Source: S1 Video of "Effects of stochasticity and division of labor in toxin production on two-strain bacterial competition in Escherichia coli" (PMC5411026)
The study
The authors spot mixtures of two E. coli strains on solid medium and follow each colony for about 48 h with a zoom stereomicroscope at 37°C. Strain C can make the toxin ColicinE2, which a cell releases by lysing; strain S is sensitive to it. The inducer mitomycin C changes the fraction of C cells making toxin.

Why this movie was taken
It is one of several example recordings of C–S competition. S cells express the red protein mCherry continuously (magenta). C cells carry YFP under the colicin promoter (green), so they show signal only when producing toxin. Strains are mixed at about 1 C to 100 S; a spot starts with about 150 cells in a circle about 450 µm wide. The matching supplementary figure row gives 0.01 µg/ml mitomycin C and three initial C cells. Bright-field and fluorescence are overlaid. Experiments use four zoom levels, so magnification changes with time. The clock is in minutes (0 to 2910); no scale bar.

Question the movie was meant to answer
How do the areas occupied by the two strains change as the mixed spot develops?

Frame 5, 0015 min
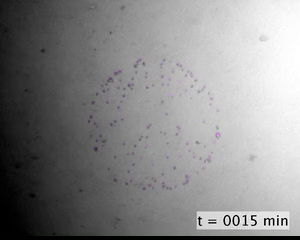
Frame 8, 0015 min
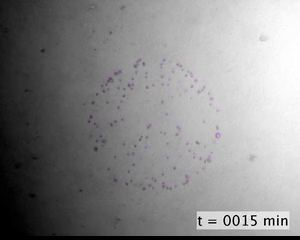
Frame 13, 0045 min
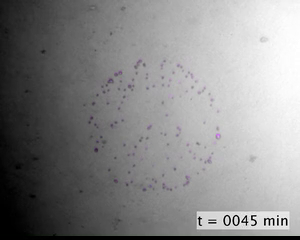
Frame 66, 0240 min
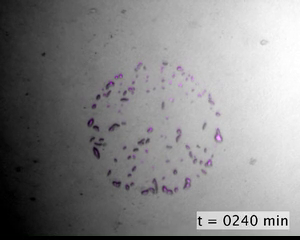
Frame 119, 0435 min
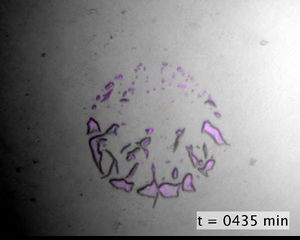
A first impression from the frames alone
Half of the founders grow, then arrest together as one contiguous territory, with no visible YFP. Frames: by about 165-240 min the founders of one half stay as compact dots, while the other half doubles again and forms patches. The arrested founders had already grown, so this is not a simple lag. The territory is contiguous, so it is not random single-cell failure. Inside it, final size looks uneven: founders along one shoulder of the rim reach clearly larger rods than those at the top and on the other shoulder, as if arrest came later or weaker there. Knowledge: ColicinE2 spreads from a lysed producer and cuts DNA in S cells. Inference: an early, short pulse from one of the few C founders could arrest half of S and remove its own source, so C spends its only cells without gaining territory. Local drying, surface or mitomycin C effects are alternatives.

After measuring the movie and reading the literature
Early toxin release halts half the founder spot
In one spot of about 150 bacteria, most sensitive founders in the upper half grow for about two hours and then stop while most in the lower half go on, and the authors themselves report that this happened because the few toxin producers in that upper part burst early.

A drop of about 150 E. coli, nearly all sensitive to ColicinE2 and a few able to make it, was filmed as it grew. The first reader saw half of the founders grow and then stop as a block, and guessed that a producer had burst early and spent itself. The observation holds, and the paper gives that explanation for this very spot.

What cannot be tested comes first. No S-only, resistant-S or raw YFP movie is supplied, so the toxin's role here rests on the authors' word and indirect signs. They found producers by YFP, by lack of red, 'and/or' from the later toxin effect, so any distance test from their circles may be circular. 'No visible YFP' means little: none of the four experimental overlays shows green at these times.

What is seen: the two halves start alike and stay close to 120 min, then part (7.8 vs 11.2 at 240 min). From 180 to 300 min, 32 of 53 upper founders but only 5 of 53 lower ones are nearly still. By distance from the marked producers the arrested counts are 26 of 34 within 120 µm, 8 of 26 at 120-200 µm and 3 of 46 beyond. Two of three marked producer blobs fade, as do only 2 of 106 other founders; the third hardly changes, so lysis of all three is not confirmed in the pixels.

What goes against a finer reading: the nearest founders do not stop first, arrest times are weakly ordered, the producer map can be turned by 10-20 degrees at little cost, a single source fits nearly as well, and distance cannot be separated from a vertical gradient in one spot. Drying therefore stays possible, though the other three spots show no vertical bias.

Half-spot arrest occurs in none of the three other experimental movies. The extinction movie shows it spot-wide (66 of 98 founders); the C-wins movie does not (8 of 108).

The source covers the event outright. The video legend says producers kill S cells in the upper part; S2 Fig row A shows this spot with three circled producers and says they release toxin, die and fail to stop S; the Results draw the general lesson. A follow-up reports lysis about 70-150 min after induction, compatible with the timing. Left over is a distance count that the stated toxin range already implies. A sound reading of the movie, and an ordinary one.

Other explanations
(1) Drying, surface or focus effect on the upper half, about 3%. For: a vertical gradient fits nearly as well (rho 0.46 vs 0.52). Against: halves close to 120 min; no vertical bias in 3 of 3 other spots (-0.14, -0.02, -0.05); fading of marked blobs. Not excluded without an S-only spot. (2) Mitomycin C alone, about 1%. Against: it is in the medium and cannot itself choose a half; in S3 (row D, also 0.01 µg/ml) only 8 of 108 founders stop. (3) Illumination or saturation, about 1%. The light gradient runs left-right; upper-lower difference in 120-240 min growth is present on both sides (0.74 vs 1.23 left, 0.62 vs 0.91 right). (4) Crowding or nutrient limitation, about 1%. For: local density correlates weakly with slower growth (rho -0.23). Against: dense clusters outside the territory grow on. (5) Simple lag or dead inoculum, under 1%: the upper founders grew first (2.48 to 4.52).

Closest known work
Nearest: PMC5411026 (opened), the source: same spot, same event, same explanation. Left as new: only a per-founder count against distance. PMC7055308 (passages opened): same group and set-up; extinction 'due to the killing of S cells by the action of C's toxin and loss of C cells due to lysis'; lysis about 70-150 min after induction depending on strain and carbon source, compatible with divergence from about 120 min here; no founder map in the passages read. PMC4353708 (passages opened): heterogeneous timing of ColicinE2 expression at low stress; passages concern C cells. PMC7372221 (passages opened): colicin E8 from a neighbouring colony, edge cells fail to divide, effect depends on distance; colony to colony, not from single founders. PMC9122948 (abstract in search only): founder placement decides colony outcome.

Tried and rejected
YFP search: no green above compression level in any experimental movie to 420 min, so uninformative. Nearest-first arrest, which my first draft claimed: dropped, the under-70 µm bin does not stop before the 70-120 µm bin and arrest times are too noisy for a diffusion fit. Locating the sources from the map: rejected, small rotations and a single source fit as well. Random triplets by mean distance: only 2.5% level. Distance against a vertical gradient: not separable. Early divergence at 60-120 min: interval includes zero. Upper-left rim as later arrest: partly unequal starting size. First draft's 10 of 51 lower founders was a miscount of the denominator; recounted as 12 of 53.

